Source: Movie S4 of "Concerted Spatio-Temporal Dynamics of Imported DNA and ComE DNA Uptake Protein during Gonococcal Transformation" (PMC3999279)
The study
The authors use fluorescence microscopy of single living gonococci to follow external DNA entering the periplasm (the space between outer and inner membranes) during natural transformation, and to examine the part played by ComE, a periplasmic DNA-binding protein.

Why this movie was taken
To follow ComE over time while the cell is exposed to transforming DNA without a dye. One of the comE gene copies is fused to mCherry, so the fluorescence reports ComE-mCherry. The added DNA is unlabelled 10 kbp fragments and is not visible. The cell is a diplococcus, two cocci joined at a septum. Left: brightfield; right: mCherry fluorescence (shown in grey). Frames are 1 min apart, 61 frames, imaged at 37°C by epifluorescence with a 100× objective; the paper says image quality is limited under these conditions. No clock or scale bar; the exact moment of DNA addition relative to the first frame is not stated. It is unsure whether the strain also lacks pilV, as most strains in the study do.

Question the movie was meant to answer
How is ComE-mCherry distributed in the cell during exposure to external DNA, and does its distribution or intensity change over time?

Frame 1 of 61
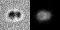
This diplococcus takes up DNA through an envelope built for the task. In work on gonococci, type IV pilus machinery brings double-stranded DNA through the PilQ secretin in the outer membrane, helped by recognition of a short uptake sequence. ComE, a small DNA-binding protein in the periplasm, is thought to bind the incoming duplex and keep it from sliding back, so that binding itself helps pull the DNA in. A single strand then crosses the inner membrane through ComA. Because the added 10 kbp fragments are unlabelled, ComE-mCherry is the only reporter here: if ComE gathers on imported DNA, an even signal should condense into foci.

At this moment ComE appears spread around both cocci, with no dominant focus. The ComE-mCherry signal follows the paired outline, slightly dimmer inside the larger coccus and somewhat stronger along parts of its edge and toward the septum, as expected for protein in a thin shell, where two envelopes lie close together at the division plane. Blur and noise make the smaller patches untrustworthy. Brightfield shows two dense cocci joined at a constriction, so the cell is probably well into division. This looks like ComE largely unoccupied by DNA, though DNA may already have been added.

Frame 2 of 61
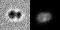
ComE may be starting to gather beside the septum, but one frame cannot establish it. The ComE-mCherry signal still fills the envelope of both cocci, while a patch on one side of the junction, already faintly present a minute ago, now stands out more clearly against its surroundings. The larger coccus's interior remains slightly dim.

A small protein free in the periplasm should mix around a cell this size in seconds to tens of seconds, so a patch that lasts for minutes would need something to hold it. Imported DNA is the obvious candidate: each long duplex could bind many ComE molecules, drawing them from the surrounding pool. The alternative is geometry. Two envelopes meet at the septum, and the fluorescent pair has tilted slightly, so a small roll or focus change could brighten one side of that double layer without moving any ComE. Persistence, with dimming elsewhere, would favour binding.

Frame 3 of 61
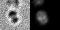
The diplococcus has swung through about 70° within a minute, probably because type IV pili attached and retracted unevenly. In gonococci, these pili drive twitching motility and also support DNA uptake. A second cell, also carrying ComE-mCherry, now lies at the edge of the field; pili may have drawn the two closer, or it may have bumped the pair, though flow or a crop that follows the cell could also explain this.

The ComE patch beside the septum has turned with the cell, since it lies on the side of the junction that the rotation predicts. That makes it less likely to be a chance fluctuation. A second patch now appears across the junction, and the smaller coccus shows a dimmer centre inside a brighter rim. Paired patches could be two DNA-bound ComE clusters, but they also fit a continuous periplasmic shell folding inward at the constriction, seen edge-on. ComE still fills the rest of the envelope, so there is no clear depletion of the pool.

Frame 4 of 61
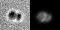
ComE now traces an arc along the division plane, which favours septal geometry over two DNA-bound clusters. The diplococcus has swung back by about 55°, close to the direction it held two minutes ago, and both patches flanking the junction have turned with it. They now look like the ends of a continuous ComE-mCherry band along the larger coccus's septal face, strongest at one end. A periplasm folding inward between daughters would give this pattern when seen edge-on, because the envelope layers stack up along the line of sight. The brighter end could still hold some DNA-bound ComE, probably without enough to drain the pool, since both cocci keep their rim signal.

The constriction looks sharper in brightfield, but one minute is too short for much septal growth, so the new viewing angle probably exposes it better. The neighbouring cell has left the field just as the pair swung back. Swinging out and returning while a neighbour comes and goes fits a surface-tethered pair briefly pulled or pushed by that cell, through pili or simple contact, better than steady twitching, though flow is not excluded.

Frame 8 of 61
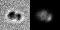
ComE is now gathering in the smaller coccus, the first change that looks like a real redistribution. A faint brightening along its outer edge, away from the septum, grew over three to four minutes into a streak and then a compact patch, now the brightest ComE-mCherry in the pair. The smaller coccus's share of the pair's signal rose from about 27% to 34%. Meanwhile the larger coccus lost about 15% of its signal, mostly from the septal band, while its far side changed little and its remaining envelope still shows a rim. Slow build-up at one site with loss elsewhere is what imported DNA would cause by capturing mobile ComE, possibly drawing on a periplasm still shared across the septum, although the larger coccus lost about twice what the smaller one gained.

The diplococcus barely turned in brightfield, so in-plane rotation cannot explain the shift. A tilt that brought the smaller coccus into focus and blurred the other still could, and the DNA itself is unseen. The constriction persists without the band, so my earlier explanation by septal geometry alone now looks too simple.

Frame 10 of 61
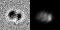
ComE stays concentrated in the smaller coccus for another two minutes, which strengthens the case that something is retaining it there. The patch is still compact and bright after one minute, then lengthens into a streak along the coccus's outer side by the second, remaining the strongest ComE-mCherry signal in the pair. Freely diffusing protein should have evened out by now, so imported DNA is probably holding it. A 10 kbp duplex is about 3.4 µm long when stretched, longer than a coccus is wide, so bound DNA could spread along the periplasm, or more fragments could have entered beside the first.

The streak could also be the curved envelope seen edge-on after a slight tilt, since the pair hardly turns in brightfield. The larger coccus keeps a dimmer, uneven signal, with a faint strip again near its septal face. Thus its ComE pool is not exhausted, and the septal band's earlier loss was at least partly a matter of viewing angle or focus.

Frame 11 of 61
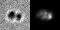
ComE in the smaller coccus has drawn into a tighter and brighter focus at the outer envelope, but this looks like the same ComE becoming more compact or better focused, not fresh capture. The focus sits where last minute's streak was already strongest, and its peak rose by about a fifth while the smaller coccus's total ComE-mCherry changed by only about 1%. ComE bridging or coating the DNA might pack it into a small volume. That makes my idea of DNA stretched along the periplasm less likely: the streak was probably a compact cluster blurred or seen at an angle.

The larger coccus keeps a dim, patchy ComE signal, with a weaker spot near its septal face and a darker gap toward its far side. These details and the gap between the cocci are also sharper, so improved focus may account for much of the brightening. It would not by itself explain why the smaller coccus has held the strongest signal for several minutes.

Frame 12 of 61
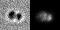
The smaller coccus still holds the strongest ComE signal, at the same outer site, so whatever retains ComE there has lasted into another minute. The focus itself has dimmed and broadened, while ComE-mCherry along the larger coccus's septal face has become a more continuous band. The peak fell by about 16%, but the smaller coccus's total fell by only about 3%, so nearly all of its ComE is still there and has mostly become less sharply concentrated in view. A slight focus change would do this, and a small tilt would bring the septal envelope back into edge-on view; release of ComE from imported DNA could contribute only a little.

Peak brightness thus flickers from minute to minute. The steadier evidence for DNA binding is the lasting imbalance between the cocci. A darker line still separates the septal band from the smaller coccus, and brightfield shows little movement of the pair.

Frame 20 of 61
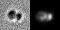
ComE in the smaller coccus recovered its strong outer cluster within a minute and has kept it for about seven minutes since. Over the first three to four of these minutes the imbalance deepened: the smaller coccus reached about 42% of the pair's ComE-mCherry, up from 27% at the start of the movie, while the larger one dimmed. The cluster stays oval, lying along the outer side in every view while the pair barely turns. That fits ComE held on periplasmic DNA, replenished or cleared slowly, though the DNA remains unseen.

For the last four minutes both cocci have brightened, the larger by about a third, raising the pair's total by about a quarter. So large a rise so quickly is probably a focus or tilt change, since brightfield contrast shifted too, although some new ComE-mCherry is not excluded. The larger coccus's pool is now an arc along its septal face and one flank around a darker centre, perhaps a second, weaker accumulation. If the septum has already sealed, the two periplasms could no longer exchange ComE, and the imbalance between cocci could last without DNA; the uneven distribution within the smaller coccus would still need binding or geometry.

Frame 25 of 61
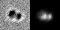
ComE is now gathering in the larger coccus too, beside the septum, so the pair appears to hold two accumulations instead of one. The arc along that coccus's septal face and flank changed little for three minutes apart from a brief flicker. Over the last two it thickened and brightened into a broad patch matching the smaller coccus's cluster in peak brightness, while its far side faded slightly. That pattern fits local capture, with DNA imported into the larger coccus probably binding ComE from its own periplasmic pool, which would work even if the septum has sealed. The smaller coccus keeps its cluster, rounder and little dimmer at its peak, but its total ComE-mCherry has fallen by nearly a fifth over these five minutes, so some ComE might also have crossed if the septum is open.

The larger coccus's brightfield outline changed over the same minutes and the fluorescent outline of the pair shortened in the last one, so tilt or focus could account for part of this. The imbalance between cocci that I treated as the steadier evidence for DNA binding has largely disappeared; uneven ComE within each coccus is now the better sign, and the new patch still has to prove lasting.

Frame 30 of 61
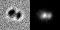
ComE in the larger coccus has now condensed into a single compact focus beside the septum, so the accumulation has passed the test of lasting. The broad patch drew in over about two minutes, its extension along the flank fading as the centre brightened, and the focus has since held as the strongest ComE-mCherry signal in the pair. Gradual tightening followed by persistence fits ComE gathering on imported DNA, perhaps compacting it. The coccus's far side is depleted, at roughly 60% of its level at the start of the movie, but not empty.

The larger coccus's total ComE-mCherry did not rise during these five minutes, so the focus formed by rearranging ComE already in that coccus. The smaller coccus's cluster has meanwhile dimmed and spread, losing about 15% of its signal, so it was a less stable store than it looked. Because the larger coccus shows no matching gain, the loss is not evidence that ComE crossed the septum; clearance of DNA would free ComE but not remove it from the coccus, so focus, tilt or bleaching probably explain much of it. Brightfield shows little turning, although a slight tilt could still favour one coccus over the other.

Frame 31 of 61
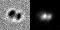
ComE stays gathered in the larger coccus beside the septum for another minute, with no redistribution larger than the usual flicker. The focus remains the strongest ComE-mCherry signal in the pair and keeps its place next to the junction, while a dimmer shoulder extends from it along the same coccus's flank and the far side stays depleted. Unbound periplasmic protein would be expected to even out well within this time, so ComE is probably still held on something, most likely imported DNA, with the shoulder being either less tightly packed complex or the curved envelope seen at an angle.

The smaller coccus keeps its weaker, broader signal, slightly stronger toward its outer side, and shows no further loss. That gives no support this minute to ComE crossing the septum into the larger coccus's focus. The larger coccus's brightfield contrast has changed a little, so a small tilt or focus shift could account for the fine differences in shape.

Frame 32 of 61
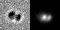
ComE stays held in the larger coccus beside the septum, with no clear redistribution this minute. The whole pair has shifted slightly in brightfield, and the ComE-mCherry focus has moved with it by about the same amount, so the cluster keeps its place within the coccus. That fits ComE retained on something inside the periplasm, probably imported DNA, though it does not show whether that complex is anchored to the envelope or simply too large to diffuse far in a minute.

The focus looks rounder, its flank shoulder is less distinct, and the smaller coccus's weaker signal has become a short oval behind a clearer dark gap. Brightfield contrast changed in both cocci at the same time, so a small tilt or focus shift probably explains these shapes better than ComE movement. The gap separates the two ComE pools optically, but cannot tell us whether the septum has sealed the periplasms apart.

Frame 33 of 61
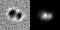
ComE remains clustered in the larger coccus beside the septum, with no redistribution beyond the usual flicker. The pair has moved by about a quarter of a coccus width in brightfield, and both ComE-mCherry accumulations have moved with it by nearly the same amount. The cluster therefore keeps its position within the cell for another minute, as expected if ComE is bound to something too large or too confined to mix freely, probably imported DNA. The movement itself could be a short pilus-driven step or simply drift.

The focus is slightly softer, with its flank shoulder visible again, while the smaller coccus's weaker signal looks rounder and a little dimmer. Because the shoulder comes and goes as the brightfield contrast changes, it probably reflects tilt or focus rather than ComE binding and release. The furrow between the cocci looks cleaner in brightfield, but the ComE gap has not widened, so this does not show that the septum has advanced or sealed.

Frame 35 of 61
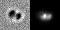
ComE is still held in the larger coccus beside the septum, now at least five minutes after it condensed there. Its focus changed little over the first minute, then became narrower and brighter against its surroundings as the smaller coccus's signal spread from a round spot toward its outer edge. Lasting retention at one place still fits ComE bound to imported DNA, but this latest sharpening is within the earlier flicker and does not show fresh capture.

The dark ComE gap between the cocci has partly filled in, while brightfield shows the two bodies more clearly separated. Those opposite changes make a tilt or focus shift more likely than ComE crossing the septum, and they mean that the gap is a poor guide to whether the periplasms are still connected. The smaller coccus keeps a substantial pool, so the larger coccus's focus has not drained it.

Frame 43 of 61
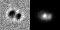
ComE has settled into a stable arrangement: the cluster beside the septum in the larger coccus has lasted eight more minutes, about thirteen since it condensed. It stays the strongest ComE-mCherry signal in the pair, softening and sharpening only within the usual flicker. Such persistence fits periplasmic DNA binding ComE about as fast as it is lost, with few fragments probably arriving or leaving through ComA. A fixed aggregate of the fusion protein would also persist, and because brightfield shows almost no turning, a constant view of the layered septal envelope could contribute too.

The smaller coccus keeps its weaker pool, mostly as an oval across the dark gap, at a nearly constant 28–30% of the pair's signal, so ComE is not visibly continuing to shift from one coccus to the other. The larger coccus's far side keeps a faint haze of ComE, no dimmer than when the focus condensed, though some of it may be blur from the focus.

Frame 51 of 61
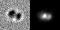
ComE stays locked in the same arrangement for eight more minutes, so the cluster beside the septum in the larger coccus has now lasted about twenty-one minutes since it condensed. Its ComE-mCherry focus keeps its place and remains the strongest signal, with no steady growth or loss. In other competent bacteria, a strand crosses the inner membrane at roughly 100 nucleotides per second, so a single 10 kbp fragment would be cleared in about two minutes. If DNA is holding ComE here, the cluster is therefore probably a periplasmic reservoir of several fragments, either waiting for ComA or replaced as they leave. Gonococci are reported to hold at most about 40 kbp in the periplasm [PMC10046745], which would be about four such fragments. A fixed fusion-protein aggregate would look the same.

The smaller coccus keeps its weaker pool, which in the last minute curves along the outer envelope and joins the larger coccus's signal on one side; this is too brief and blurred to show ComE crossing. The constriction has not visibly deepened.

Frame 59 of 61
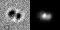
ComE holds the same arrangement for eight more minutes, so the focus beside the septum in the larger coccus has now lasted about twenty-nine minutes. It remains the strongest ComE-mCherry signal, wavering only within the usual flicker, and the far side stays depleted but not empty. In other work on gonococci, the amount of ComE is thought to set how much DNA the periplasm can hold [PMC10046745]. A steady focus would be compatible with a filled store in which imported fragments replace those lost, but it cannot show saturation, and an inert fusion-protein aggregate remains possible.

The smaller coccus's ComE forms a broad, fairly even patch meeting the focus. The ComE gap is shallower while brightfield still shows a clear furrow, so overlapping blur explains this better than ComE crossing the septum.

Since the focus condensed, the two cocci have kept the same spacing and neither has begun a new division. Half an hour is about half a gonococcal generation in good medium, so growth is probably slow here, which would also help a settled ComE pattern persist. The pair's signal has faded by only a few percent over that time, so neither bleaching nor new ComE has changed the picture much.

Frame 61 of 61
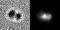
ComE ends the hour in the same arrangement, still gathered beside the septum in the larger coccus about thirty-one minutes after it condensed there. The ComE-mCherry focus softens and spreads slightly along the flank in the last minute, while the smaller coccus's patch again curves along its outer envelope. Both changes fall within earlier flicker, so they show neither ComE release nor new capture.

Over the whole movie, ComE went from a mostly envelope-wide signal to a cluster in the smaller coccus within about ten minutes, then to a lasting septal focus in the larger one by half an hour, with a weaker pool remaining elsewhere. The pair ends with a total signal within about 15% of where it began and with almost the same division between the cocci, so the lasting change is how ComE is arranged inside them. Capture of a mobile periplasmic protein by imported DNA is the likeliest cause. However, the DNA is unseen and no cell without DNA is shown, so septal geometry, focus and aggregation remain open.

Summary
Gonococci pull double-stranded DNA through the outer membrane with type IV pilus machinery. From other work, ComE is thought to bind the duplex in the periplasm and stop it slipping back, before ComA takes one strand across the inner membrane. Unbound ComE should spread through the periplasm, whereas ComE captured on DNA should condense.

ComE-mCherry began spread around both cocci (0 min). Patches and a septal band appeared over the next three minutes as the diplococcus swung out by about 70° and back, probably reflecting envelope geometry. By 7–9 min ComE had concentrated at the outer side of the smaller coccus, whose share of the signal rose from about 27% to a peak near 42% at 13–15 min. From 16 to 20 min both cocci brightened, probably in part from a focus or tilt change. By 24 min a second accumulation had formed beside the septum in the larger coccus. It condensed by about 29 min and remained the strongest focus until 60 min, while that coccus's far side stayed depleted, at roughly 60% of its first level, and the smaller coccus kept a weaker pool, again just under 30%. Binding to imported DNA is the likeliest cause, but the DNA is unseen.

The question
The movie answers this partly. It shows that ComE's distribution changes: nearly even in frame 1, clustered in the smaller coccus in frame 10, in both cocci in frame 25, then mainly beside the septum in the larger one in frames 35 and 61. Intensity changes locally more than overall. The total wavers, with a transient rise of about a quarter around 20 min, ends about 13% below its start and is almost flat for the last half hour. Redistribution is therefore more likely than new synthesis, and bleaching is slight, although focus is uncontrolled. The brightest point of the late focus reaches the display ceiling, so its peak cannot be followed there.

The movie does not establish that DNA causes the change: the DNA is unlabelled, its addition is untimed, and no DNA-free cell is shown. In the companion movie of a single coccus exposed to unlabelled DNA, ComE also starts even and condenses into a lasting focus from about 4–5 min, so a dividing septum is not required for clustering. In *Vibrio cholerae*, the related ComEA-mCherry is evenly spread and mobile without DNA and forms foci when DNA is added, whereas periplasmic mCherry alone does not [PMC3879209].

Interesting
First, the two cocci accumulated ComE at different times, and the smaller one's cluster weakened as the larger one's condensed (24–29 min). However, the larger coccus gained no total signal while its focus condensed, so its own ComE was rearranged and exchange is not supported for those minutes. The cocci may import DNA independently; in the companion movie with labelled 10 kbp DNA, one coccus of a pair also loads far more than the other. Confidence is moderate for the sequence, low for exchange. Bleaching ComE-mCherry in one coccus and watching the other would test this.

Second, the lasting focus lies beside the septum. Uptake machinery or trapped DNA might favour that site, although stacked envelopes also brighten it, and a slight change of pose accompanied its appearance. Confidence is low. Imaging labelled DNA, PilQ and an inert periplasmic protein in many cells, with z-stacks, would separate these.

Third, the focus persisted about thirty-one minutes, during which the spacing of the cocci did not change. It could be a DNA reservoir with ComE exchanging, or a fixed aggregate in a slow-growing cell. Confidence is high for persistence, low for cause. Bleaching the focus would measure exchange, and DNA-free, uptake-deficient and comA mutant cells would test dependence on import and clearance.

